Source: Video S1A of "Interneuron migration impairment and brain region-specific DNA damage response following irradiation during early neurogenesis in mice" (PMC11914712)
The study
The authors irradiate pregnant mice (1 Gy X-rays, or sham 0 Gy) at embryonic day 11 and examine how embryonic DNA damage affects cells of the dorsal forebrain (neocortex) and ventral forebrain (medial ganglionic eminence, MGE), including MGE-derived interneurons.

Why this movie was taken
To follow interneurons live in acute 300 µm coronal brain slices from E13.5 Nkx2.1-eGFP reporter embryos. Green is EGFP in cells of the Nkx2.1 (MGE) lineage, including interneurons. Two-photon imaging; a 72 µm z-stack (8 µm steps), starting at least 50 µm below the slice surface, was taken every 10 min for 6 h (36 frames here). Single panel, no clock; scale bar 100 µm. Video S1 has a non-irradiated (A) and an irradiated (B) slice. From file order this is probably A, non-irradiated, but no label confirms it. The authors tracked cells in the marginal and intermediate zones; neither is labelled in the frames.

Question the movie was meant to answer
How do labelled interneurons move within the slice over several hours, and how does their movement compare between non-irradiated and irradiated embryos?

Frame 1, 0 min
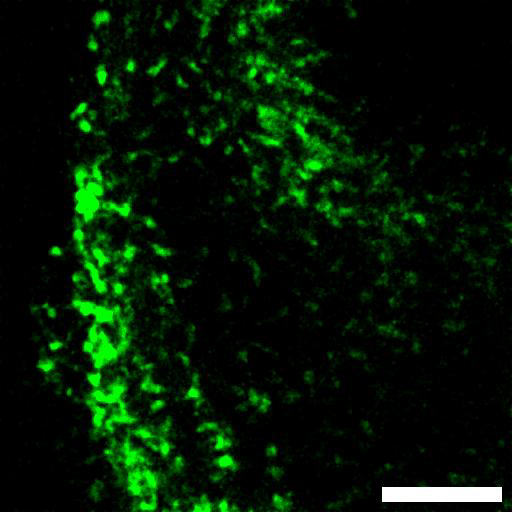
Interneurons born in the MGE are caught here partway through tangential migration, the long journey that carries inhibitory cells from the ventral forebrain into the neocortex. EGFP marks the Nkx2.1 lineage, while the radial glia, the locally born excitatory neurons and the other cells around them stay dark. From other work, such interneurons extend a branched leading process that samples guidance cues such as Cxcl12. The nucleus then follows in jumps, driven by microtubules and actomyosin, and around E13.5 the cells travel mainly in a superficial marginal-zone stream and a deeper intermediate-zone stream.

The labelled cells already fit that layout: they crowd into a narrow band along one tissue edge, probably the marginal zone, and form a looser, broader population deeper in, probably the intermediate zone. Between them lies a sparsely labelled territory, perhaps the forming cortical plate. Many cells are elongated, and one beside the densest cluster is joined to it by a strand pointing into the tissue, which could be a process or neighbouring cells in the stack. Elongation suggests polarity, but one frame cannot show direction or speed.

The experiment asks whether DNA damage at E11, two days earlier, alters this movement; this slice is probably the sham-irradiated baseline.

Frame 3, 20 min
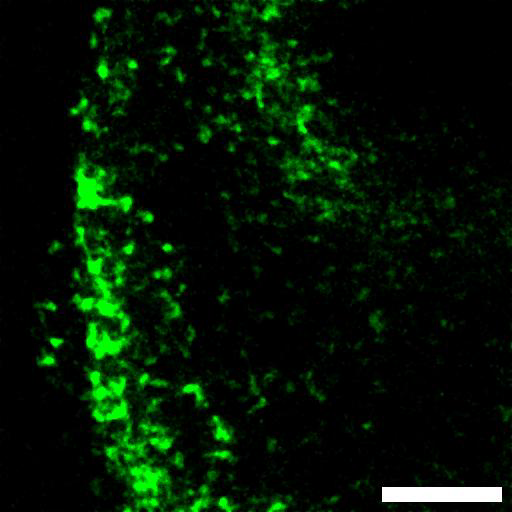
The interneurons are mostly reshaping rather than travelling far: over 20 min many superficial cells stay near their starting positions while their outlines change. One cell on the deep side of the superficial band keeps its body almost in place but turns from a compact soma with a thin extension into a bent shape, its brightest part now toward the brain surface. Just deeper in the same group, another flattens from a rounded body into an elongated one. Such changes fit process remodelling and soma deformation between nuclear jumps, though no clear jump can be followed here.

Many superficial cells also share a shift of a few micrometres, which is probably slice drift, not migration.

The strand from the densest cluster persists at all three time points, favouring a real process or lasting contact over chance alignment. In the deeper stream the labelled pattern changes more, and few cells can be matched; faster movement or cells leaving the imaged depth could both explain this.

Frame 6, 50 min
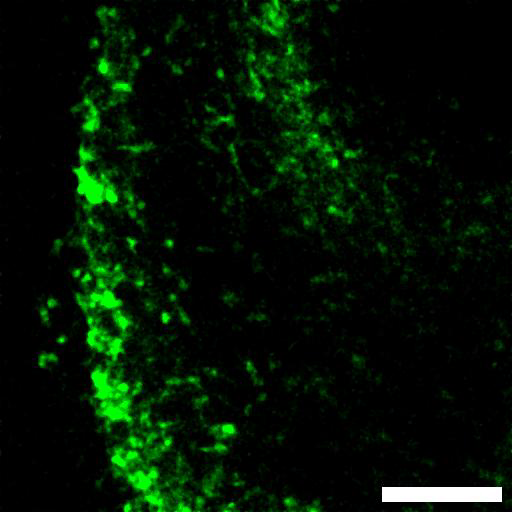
The interneurons still remodel more than they travel, and no nuclear jump can be followed with confidence. Below the superficial band, the bent cell described earlier stretches into a longer, angled profile by 30 min. By 50 min only thin, beaded segments remain near its place, fitting process extension with soma narrowing, or a soma leaving the imaged depth. Its deeper neighbour does the reverse, rounding up within several micrometres of its start, while the slender cell beside it stays put. Neighbours thus change shape independently, so slice drift cannot explain it; each cell probably runs its own cytoskeletal cycle.

The strand from the densest cluster is gone by 30 min, so my lasting contact now looks unlikely; a retracted process or chance overlap fits better.

Between the two streams, a thin process about 40 µm long now stands out beside a branched profile. It may be a leading process exploring the sparsely labelled territory, but its soma and direction are unclear.

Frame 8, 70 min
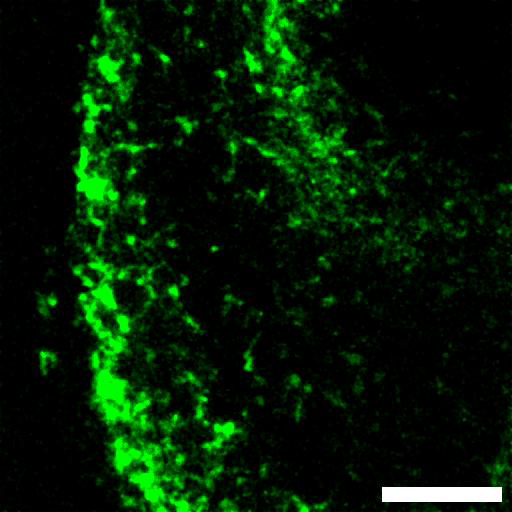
The interneurons keep probing with short-lived processes, and a soma may now be advancing. High in the superficial band, an elongated cell lies apart from its brighter neighbour at 50 min, links up with it by 60 min and joins a compact cluster by 70 min. That shift of roughly 10 µm fits a nuclear jump, though overlap within the stack could mimic it.

The sparsely labelled end of the superficial band, away from the deep stream's broad fan, also begins to fill: its signal rises from about a third to about half of that in the denser stretch. Interneurons may be spreading along the band, or entering the imaged depth; the whole field is brighter at 70 min, so the comparison within the band matters, not brightness alone.

Elsewhere somata hold position while their processes change. Below the superficial band, a bright soma stays put as a curved strand linked to it becomes prominent at 60 min, then breaks into beads, perhaps a branch being withdrawn. A cell farther from the surface also barely moves, yet by 70 min bears a thin, roughly 20 µm process, probably cytoskeletal growth during a pause.

The 40 µm process between the streams is no longer recognisable at 60 min; a short, curved profile near its upper end at 70 min fits retraction or a depth change better than sustained exploration.

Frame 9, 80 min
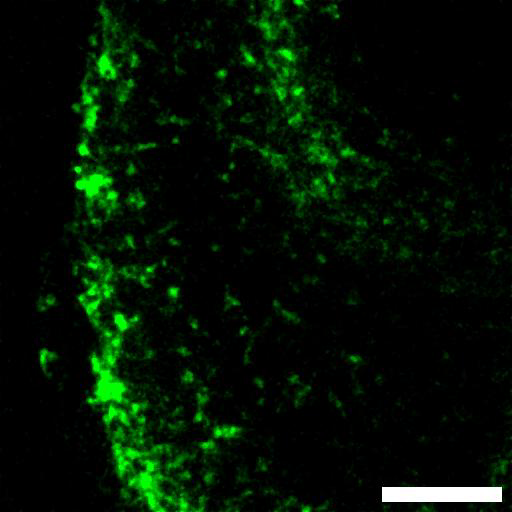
The interneurons keep changing shape around largely stationary somata, and one may be moving material along its process. Below the upper superficial band, a slender cell keeps its deep tip in place while its brightest part shifts about 10 µm toward that tip. This fits a soma or cytoplasmic swelling advancing into the leading process, as known before nuclear jumps, but one step does not prove it.

Farther from the surface, the soma that had grown a thin process fades almost completely, while a faint strand persists along the same path. The body may have narrowed or left the imaged depth. A new elongated profile lies about 50 µm away, too far for an ordinary 10 min jump, so it is probably another cell.

The bright soma deep to the lower band stretches to roughly 25 µm and separates from its neighbour. A superficial cell holds position but gains a short side branch. Wider dimming suggests a depth or signal change, so fading alone is not migration.

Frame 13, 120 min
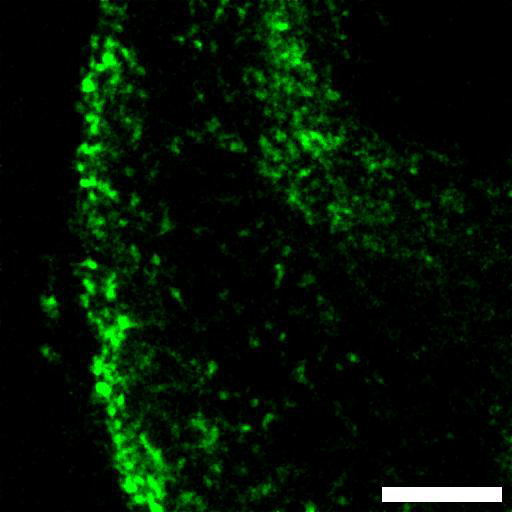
The interneurons now redistribute as well as reshape. Both dense superficial clusters thin out: the lower narrows mainly between 90 and 100 min, the upper between 100 and 110 min. Each leaves a compact soma at the surface-side edge, close to where it began. Meanwhile the band's formerly sparse end, away from the deep stream's broad fan, keeps filling until its signal is nearly three quarters of that in the denser stretch. Cells are probably spreading along the band away from their ventral source, although exchange with other depths could contribute. Deep to the lower band, an isolated soma stays put throughout, arguing against whole-slice drift.

One cell probably leaves the superficial stream. The slender cell whose swelling had moved toward its deep tip by 80 min rounds up there by 90 min and stretches by 100 min, and a matching profile lies roughly 20 µm deeper by 120 min. That fits nucleokinesis following a leading process at about 30 µm/h, though the faint 110 min profile makes its identity uncertain. Interneurons are known to make such radial excursions between streams.

The deep stream also looks broader and fuller, but its width fluctuates, so arrival of cells is unproven.

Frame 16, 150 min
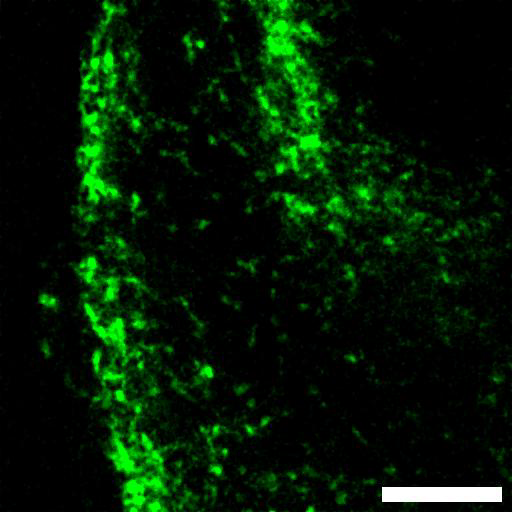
The interneurons now regroup within their streams, while several isolated cells pause. Deep to the lower superficial band, a slender soma rounds up and brightens but moves only about 5 µm in 30 min. Just inside the upper band, another holds position and gains a short, beaded extension. This fits somata waiting between nuclear jumps while their processes keep remodelling.

The lower superficial cluster loosens further: the compact soma that had stayed at its surface edge is lost between 130 and 140 min, and by 150 min a profile about 25 µm long lies nearby along the surface. It could be a cell oriented for tangential migration, but its link to the lost soma is unproven.

The deep stream tightens and breaks into brighter groups by 150 min, and since 120 min its signal gains by more than a third relative to the superficial band. Cells may be arriving along it from the ventral side and clustering, although a slow change of depth or signal could do the same. Between the streams, a branched profile about 30 µm long becomes clear at 150 min, probably an exploring process. The proposed excursion out of the superficial stream cannot be followed further.

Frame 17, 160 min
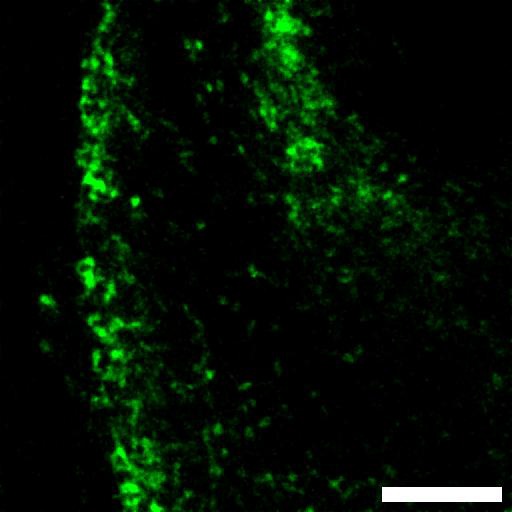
The interneurons mainly shorten and remodel their processes in this interval, while their somata barely travel. Just inside the upper superficial band, the paused cell loses its short extension and rounds into a compact soma within a couple of micrometres of its earlier position. That fits withdrawal of a process during a pause. Its neighbour nearer the top does the opposite, stretching from a compact body into a slanted profile roughly 20 µm long. These opposite changes suggest that each cell repolarises on its own schedule, probably by local actomyosin and microtubule remodelling.

Between the streams, the branched profile breaks into two short pieces, so its exploration was brief or it left the imaged depth. The 25 µm profile along the lower surface also fragments, weakening my suggestion that it was a cell set for tangential travel.

The deep stream's brightest group opens into a ring-like cluster, while its fringe fades. General dimming makes cell dispersal there unproven.

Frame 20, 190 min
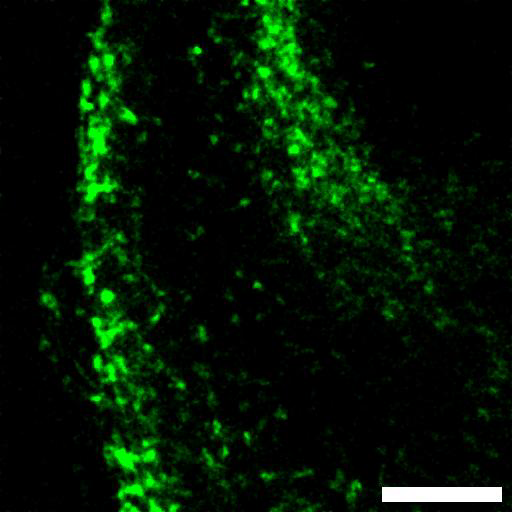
The interneurons mostly pause and consolidate their somata in this interval, although one may be leaving the deep stream. At 170 min a small body sits at that stream's superficial edge. By 180 min it is a faint, stretched profile, and by 190 min a compact one lies about 20 µm closer to the surface. That sequence fits nucleokinesis along a leading process, but a faint spot already lay near the endpoint at 160 min, so a different cell could be reappearing.

Several cells between the streams stay within about 5 µm, arguing against drift. The slanted cell inside the upper band also stays put while thickening, and a superficial neighbour lower down rounds up by 180 min. Nearby, an oblique process about 45 µm long appears only at 190 min, perhaps rapid outgrowth or entry into the imaged depth.

The deep ring persists at 170 min but dissolves by 180 min, so it was no stable cluster. The stream's fringe returns at 170 min, so its earlier fading was not lasting dispersal.

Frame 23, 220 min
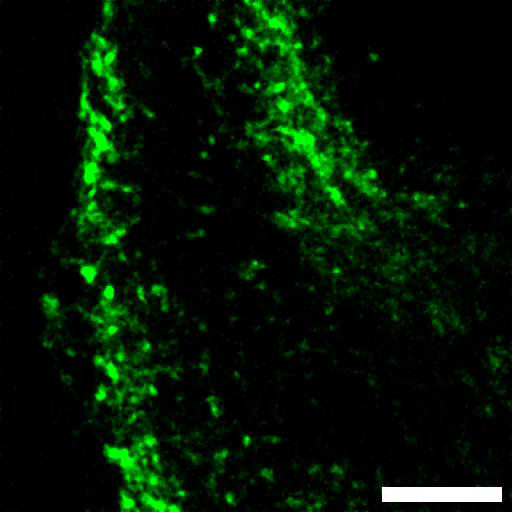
One interneuron now gives the clearest candidate so far for a complete pause-and-advance cycle, crossing the sparse territory toward the brain surface. The soma that had moved out from the deep stream's edge carries a faint surfaceward process at 190 min. It rounds up almost in place by 200 min, then stretches and advances about 21 µm by 210 min and 17 µm by 220 min. A second cell nearby ends within a few micrometres of its start, so drift cannot explain this. The sequence fits nucleokinesis along a leading process, probably driven by actomyosin and microtubules, although the faint 210 min profile leaves some doubt about identity.

Farther up this territory, a small soma stays fixed while a process roughly 40 µm long stands out on one side at 200 min, then fades as a branched strand appears on the other. It may be repolarising.

The superficial band also closes a gap: a stretch beside the upper dense group, sparsely labelled at 190 min, matches the rest of the band by 220 min. The 45 µm process lying across this stretch is lost by 200 min, and an elongated body forms near its deep end by 210 min, perhaps a soma following it or another cell. Cells may be moving into the gap, or rising into the imaged depth.

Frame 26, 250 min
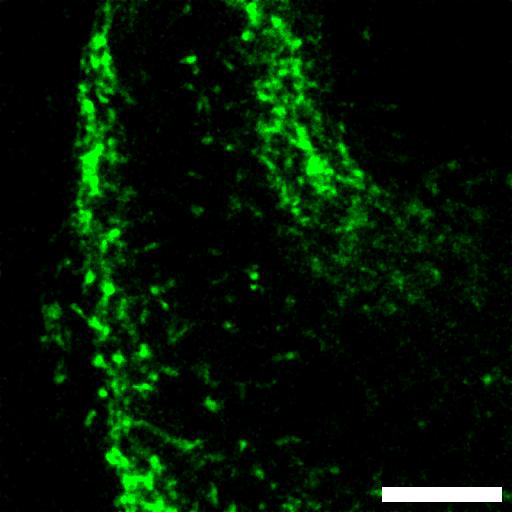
A second interneuron now takes its turn crossing the sparse territory, while the one that advanced until 220 min pauses. The second soma, which had been waiting beside the first, advances roughly 14, 17 and 11 µm toward the brain surface in successive 10 min steps, about 40 µm in all, or roughly 80 µm/h. A faint tip ahead of it at 230 min and a slender body along the same line at 240 and 250 min fit a leading process guiding the nucleus. The first cell shifts about 5 µm by 230 min and then stops, so neighbours in the same territory run their cycles out of step. In other work, such asynchronous pausing controls the flow of interneurons into the cortex (PMC5847171).

Farther up, the cell I suspected of repolarising extends toward the surface by 240 min and becomes an elongated body about 9 µm from its earlier position by 250 min, partly surfaceward, supporting reorientation. Near the deep stream, a ragged profile condenses into a bright soma with a short strand by 240 min; the soma then stays put as the strand disappears.

Lower down, a strand about 60 µm long joins the superficial band to a deeper body at 250 min, perhaps a process, but overlap is possible.

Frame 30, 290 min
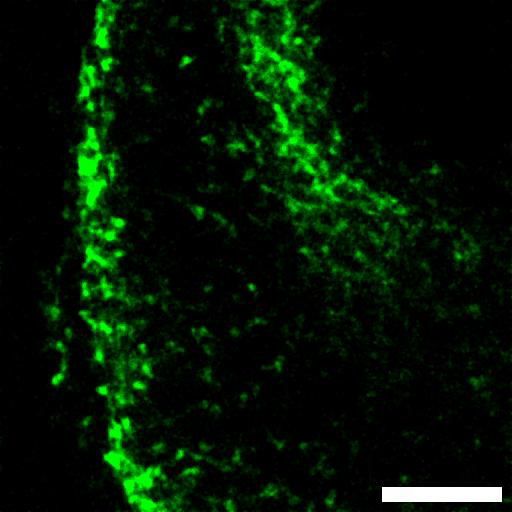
The interneuron that stopped after its surfaceward run now shows the search phase of migration clearly: it extends a process toward the brain surface while its soma waits. The soma stays within about 3 µm throughout, but a faint surfaceward extension roughly 20 µm long at 270 min reaches about 30 µm by 290 min. It is probably a leading process built by microtubule and actin growth, with no new nuclear jump yet, so this cell has now been seen both to advance and to pause.

A neighbour just deeper, joined to it by a thin strand at 260 min, moves about 12 µm toward it by 280 min, then stretches into a slender profile pointing back toward the deep stream. It could be a following cell with a trailing process, but contact between the two is unproven.

At the deep stream's superficial edge, a branched profile stands out at 280 min and partly separates by 290 min, perhaps a cell exploring outward.

The 60 µm strand lower down is gone by 260 min, so it was no lasting connection.

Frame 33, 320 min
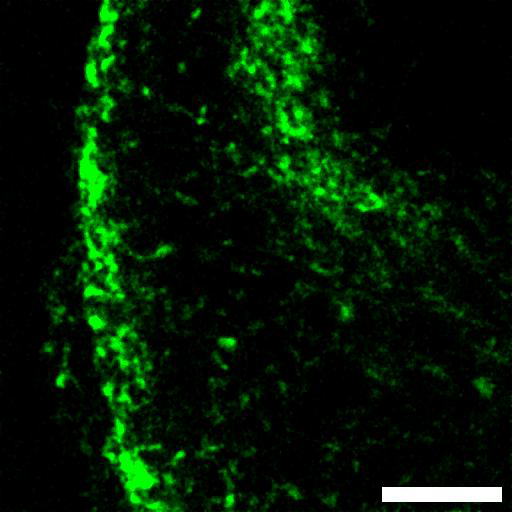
The interneuron that waited at 290 min probably advances again, while another enters the same search phase. The waiting soma stays nearly still to 300 min as its process bends. By 310 min only a faint slender profile remains, lying along the process's path, and by 320 min an elongated body sits about 20 µm ahead on that path. That fits nucleokinesis along the leading process after a pause of roughly 70 min, though the thin 310 min profile leaves some doubt about identity.

A different cell probably accounts for a compact soma that appears roughly 30 µm away at 310 min, off that path and with no earlier process pointing to it. By 320 min it is about 12 µm farther on, with a curved, probably leading process reaching the superficial band. It may have come up from outside the imaged depth.

Farther up, a soma shifts only several micrometres as a faint surfaceward strand appears at 310 min and becomes a clear process of about 30 µm by 320 min. Two nearby somata barely move, arguing against drift. The deep stream again forms a ring-like group, consistent with transient rearrangement rather than stable clustering.

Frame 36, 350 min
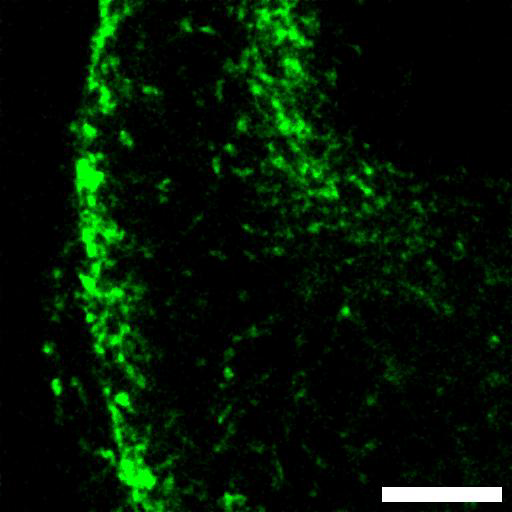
The interneurons end the movie as they began, combining brief advances with pauses, and one probably joins the superficial stream. The cell with the curved process moves its soma about 14 µm along it by 330 min, supporting nucleokinesis. It is lost by 340 min, so it either merged with the superficial band or left the imaged depth. The interneuron that had resumed its advance by 320 min probably also shifts nearly 20 µm surfaceward, mostly by 330 min, and ends forked, perhaps as its leading process branches.

Nearer the deep stream, two cells hold position, arguing against drift. Beside them, a faint strand running parallel to the surface thickens into a compact body by 350 min, probably a soma entering a process, though a depth change could mimic it.

The cell that had extended a 30 µm process completes no clear jump: the process breaks up by 330 min. The ring-like group also collapses by then. Individual cells thus move irregularly in differing directions, while both streams persist.

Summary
Interneurons born in the MGE occupy two cortical streams, a dense superficial band (probably marginal zone) and a broader deep group (probably intermediate zone). Nkx2.1-lineage EGFP shows where they are, not what guides them. In other work, a branched leading process samples cues such as Cxcl12, and actomyosin contraction behind the nucleus, helped by microtubules, then drives it forward (PMC4396449). The movie fits this cycle without showing the molecules.

For the first 80 min the cells mainly reshape, growing and losing processes around nearly stationary somata. From about 50 to 120 min the sparse end of the superficial band fills while its dense clusters thin, and one cell probably leaves inward. Between 150 and 190 min many cells pause. Two neighbours then cross toward the surface in turn: one advances about 36 µm from 200 to 220 min and stops, then the second advances about 40 µm from 220 to 250 min. The first waits about 70 min, grows a process of about 30 µm by 290 min, and probably advances again by 320 min. A gap in the superficial band closes between 190 and 220 min. Both streams persist to 350 min while their groupings change.

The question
The movie answers partly. Labelled interneurons move irregularly: somata pause for tens of minutes while processes remodel, then some advance about 10–20 µm per 10 min. The best evidence is the pair of cells at 200–250 min, which average roughly 80–110 µm/h in their runs while the other barely shifts. In cultured MGE interneurons, mean speed was about 55 µm/h and the maximum about 130 µm/h (PMC7642122), so these runs lie within the known range. The inward candidate at 80–120 min averages roughly 30 µm/h but is less certain. Directions differ, including both ways across the sparse territory. The filling of the superficial band suggests net spread along it, away from the deep stream's probable ventral side, but no single cell could be followed travelling tangentially, because the cells are crowded and often lost between frames. The deep stream's signal also rises against the superficial band until about 200–230 min, then falls. The companion slice shows a similar rise and fall, so this is no sign of treatment; depth or culture changes could contribute. The comparison with irradiated embryos is not answered: neither slice is labelled, and there is one of each. It needs tracked cells from several slices per dose.

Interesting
1. Cells seem to cross the sparse territory in both directions (inward 80–120 min, surfaceward 170–250 min), and neighbours do so out of step. In wild-type E14.5 slices, about 31% of imaged deep-stream cells turned toward the cortical plate and about 16% migrated radially across the cortex, reversing polarity at its borders (PMC12440355), so exchange between streams is plausible here. Confidence is moderate for the surfaceward cells and low for the inward one. Sparse photoconversion with faster 3D imaging would test it, then Cxcl12–Cxcr4 blockade could ask whether that signal holds cells in streams.

2. Deep-stream cells form ring-like groups about 30 µm across (160–170 and 320 min) that dissolve within about 10–20 min. Cells might be skirting an unlabelled obstacle such as a vessel, or aligning by chance. Confidence is low. A vessel dye and a second, ubiquitous membrane label would distinguish these.

3. A few labelled profiles lie outside the superficial band throughout the movie. They could be interneurons in the outermost marginal zone, or debris or autofluorescent meningeal cells at the pia. Their presence is clear, their identity is not. Laminin staining of the pial basement membrane, with GFP, interneuron and macrophage markers, would settle it.

